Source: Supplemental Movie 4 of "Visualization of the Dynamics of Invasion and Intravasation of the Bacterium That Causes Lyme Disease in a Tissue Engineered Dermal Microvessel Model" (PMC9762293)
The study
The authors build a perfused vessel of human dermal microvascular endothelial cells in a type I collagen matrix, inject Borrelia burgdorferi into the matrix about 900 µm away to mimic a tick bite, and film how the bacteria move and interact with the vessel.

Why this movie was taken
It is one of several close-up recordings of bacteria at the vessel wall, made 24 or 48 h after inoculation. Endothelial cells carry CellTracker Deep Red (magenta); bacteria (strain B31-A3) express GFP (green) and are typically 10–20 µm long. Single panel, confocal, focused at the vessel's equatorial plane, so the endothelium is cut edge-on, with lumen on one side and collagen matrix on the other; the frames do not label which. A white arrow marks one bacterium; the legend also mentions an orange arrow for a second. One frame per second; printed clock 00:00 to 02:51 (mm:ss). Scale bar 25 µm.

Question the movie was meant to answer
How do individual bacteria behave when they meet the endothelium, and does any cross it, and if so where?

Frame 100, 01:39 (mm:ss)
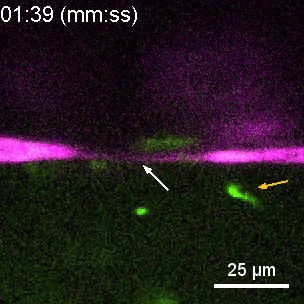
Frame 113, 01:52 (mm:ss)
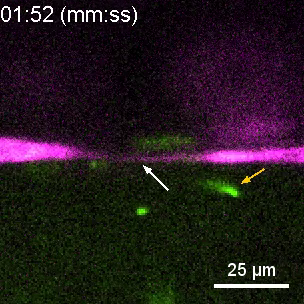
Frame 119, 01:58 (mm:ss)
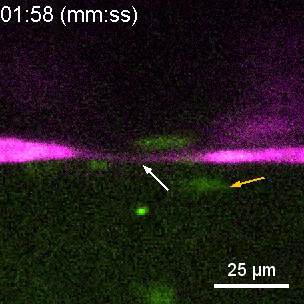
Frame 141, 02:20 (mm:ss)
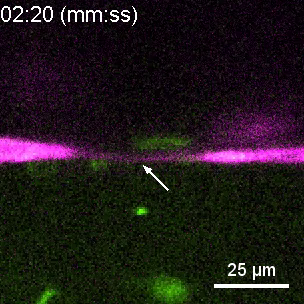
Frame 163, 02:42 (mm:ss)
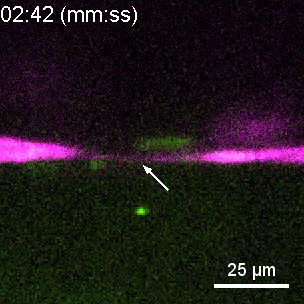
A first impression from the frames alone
A constantly reversing bacterium stops travelling for about 75 s once across, then leaves within one frame. Seen: after reversing every few seconds, the white-arrowed cell lies straight and parallel to the wall from 01:30 to 02:44 with only small jitter, its rear near the crossing site. At 02:45 a faint streak extends along the lumen side, and by 02:46 the cell is gone. Inference: a lodged or adhesive rear may hold it against flow and fail suddenly, so release rather than crossing would be the slow step. A change in motility, from the loss of collagen to push against or from shear aligning the body, would look similar. The visible body stands off the layer, so the holding point is not seen.

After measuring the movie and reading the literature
Lyme bacterium hangs by its tail before release
After swimming back and forth through a gap in a vessel wall, one Lyme bacterium lies trailing inside the vessel for 73 seconds and then vanishes within about a second, a behaviour the authors already describe and plot for many bacteria as tethering by the rear end.

What cannot be tested comes first: this clip has no z-stack, flow measurement, mutant or second flow rate, so the force or bond that holds the cell is unknown.

The hold itself is real. One bacterium that has crossed the vessel wall lies straight in the lumen for 73 of 73 frames, 01:32 to 02:44. Its rear varies by 0.47 µm and its front by 1.0 µm, both above the noise control (0.2 and 0.3 µm), and the rear drifts by only about 0.3 µm. In the next frame it is gone, leaving a faint 28 µm streak at the same height, 7.6 sd above later frames.

Rear-end tethering is the best account, at about 0.9. The same hold and one-frame loss appear in S6 (about 10 s) and S7 (about 26 s), where the rear is seen at the wall; S3 and S5 show crossing without a hold, so 3 of 5 close-ups have it. Vessels were perfused at about 4 dyn/cm2, which I estimate would clear a free cell in tens of milliseconds. Against it: in this movie the body stands 5.7 µm off the layer and no link is visible, and an out-of-plane wall is unlikely but not excluded. Release being slower than crossing is true of this cell, not of S3, S5 or the four events the paper lists without tethering.

The source paper already reports this. It states tethering of the rear for up to 100 s, shows it in Fig 3d, plots times in Fig 3e with several near 80-110 s, describes it in Movie S7's legend, and suggests that reversed rear motors resist flow. Figs 2, S4 and S5 add nothing on holds. Mouse venule work (PMC2408724) earlier found flow-aligned stationary cells with the firm end upstream, and fast reciprocal motion during escape.

A small remainder concerns withdrawal. Before its hold this cell pulled most of its visible body back through the wall three times (lumen fraction 0.67 to 0, 1.02 to 0.30, 1.08 to 0.17), with total signal varying enough that two further retreats are not counted. In S6 the held cell drew back by about half once and held again. That is 2 of 5 cells. It also goes against my earlier reading that clearing the junction ends reversal: in S4 8 of 9 earlier inserted frames had more junction signal than 95% of the hold, but S6 reversed mid-hold. I did not find withdrawal described in the passages read. The finding is real and ordinary for this dataset.

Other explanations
1. Whole body resting on out-of-plane curved wall (about 0.07). For: blurred body, 5.7 µm gap, no visible link. Against: the same pose was reached by passing through the in-focus layer; in a 150 µm vessel this shift needs about 29 µm of depth, against a stated depth of field of about 4.3 µm. A z-stack would be needed to exclude it.
2. Flow stopped during the hold (about 0.03). Against: perfusion stated, body straight, fast exit. Not measured in the clip.
3. Rear-motor reversal resisting flow (the authors' suggestion) or a pinched tail: both are forms of tethering and cannot be separated from adhesion here. For: S6 frame 34 shows a held cell drawing itself back. Against: no body material is seen in the junction during the S4 hold; estimated drag is about 60 pN (rough).
4. Imaging artefact (under 0.01): no repeated frames, no brightness or focus jump.

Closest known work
PMC9762293 (source, opened): same phenomenon, named, plotted and discussed. Nothing about the hold is left as new.

PMC2408724 (opened, passages): nearest independent work. In mouse venules, stationary adhesions lie along the flow, stable end upstream, other end mobile, about 70% of stable ends at junctions; escaping cells show reciprocal motion up to 624 µm/min, attributed to partial adhesion of the middle or lagging part. Differs: extravasation from blood, adhesions averaging 10 min. Left over after it: back-and-forth through the wall in the intravasating direction.

PMC10434219 (opened only for reversal terms; nothing relevant). Abstract only, not opened: PMC2542414, PMC9166660, PMC12546650, PMC11792520.

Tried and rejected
Averaged 73 hold frames for a link to the wall: none. Looked for creep before release: about 0.3 µm, no claim. Lag-1 autocorrelation for rhythmic motion: weak, and slow or sub-second rhythms were not tested. Background-spot drift control failed (NaN). Red-centroid wall position shifts by about 2 px with the passing magenta object, so not used. First S6 measurement used the wrong rows and was replaced by a check. Total green of the cell is not constant before the hold (297-630 in frames 70-93; hold 533 ± 91), so lumen fractions carry that uncertainty and frames 81-82 may include motion out of focus; those are not counted as withdrawals. The earlier wording that the hold begins only when the junction clears is withdrawn as a rule.

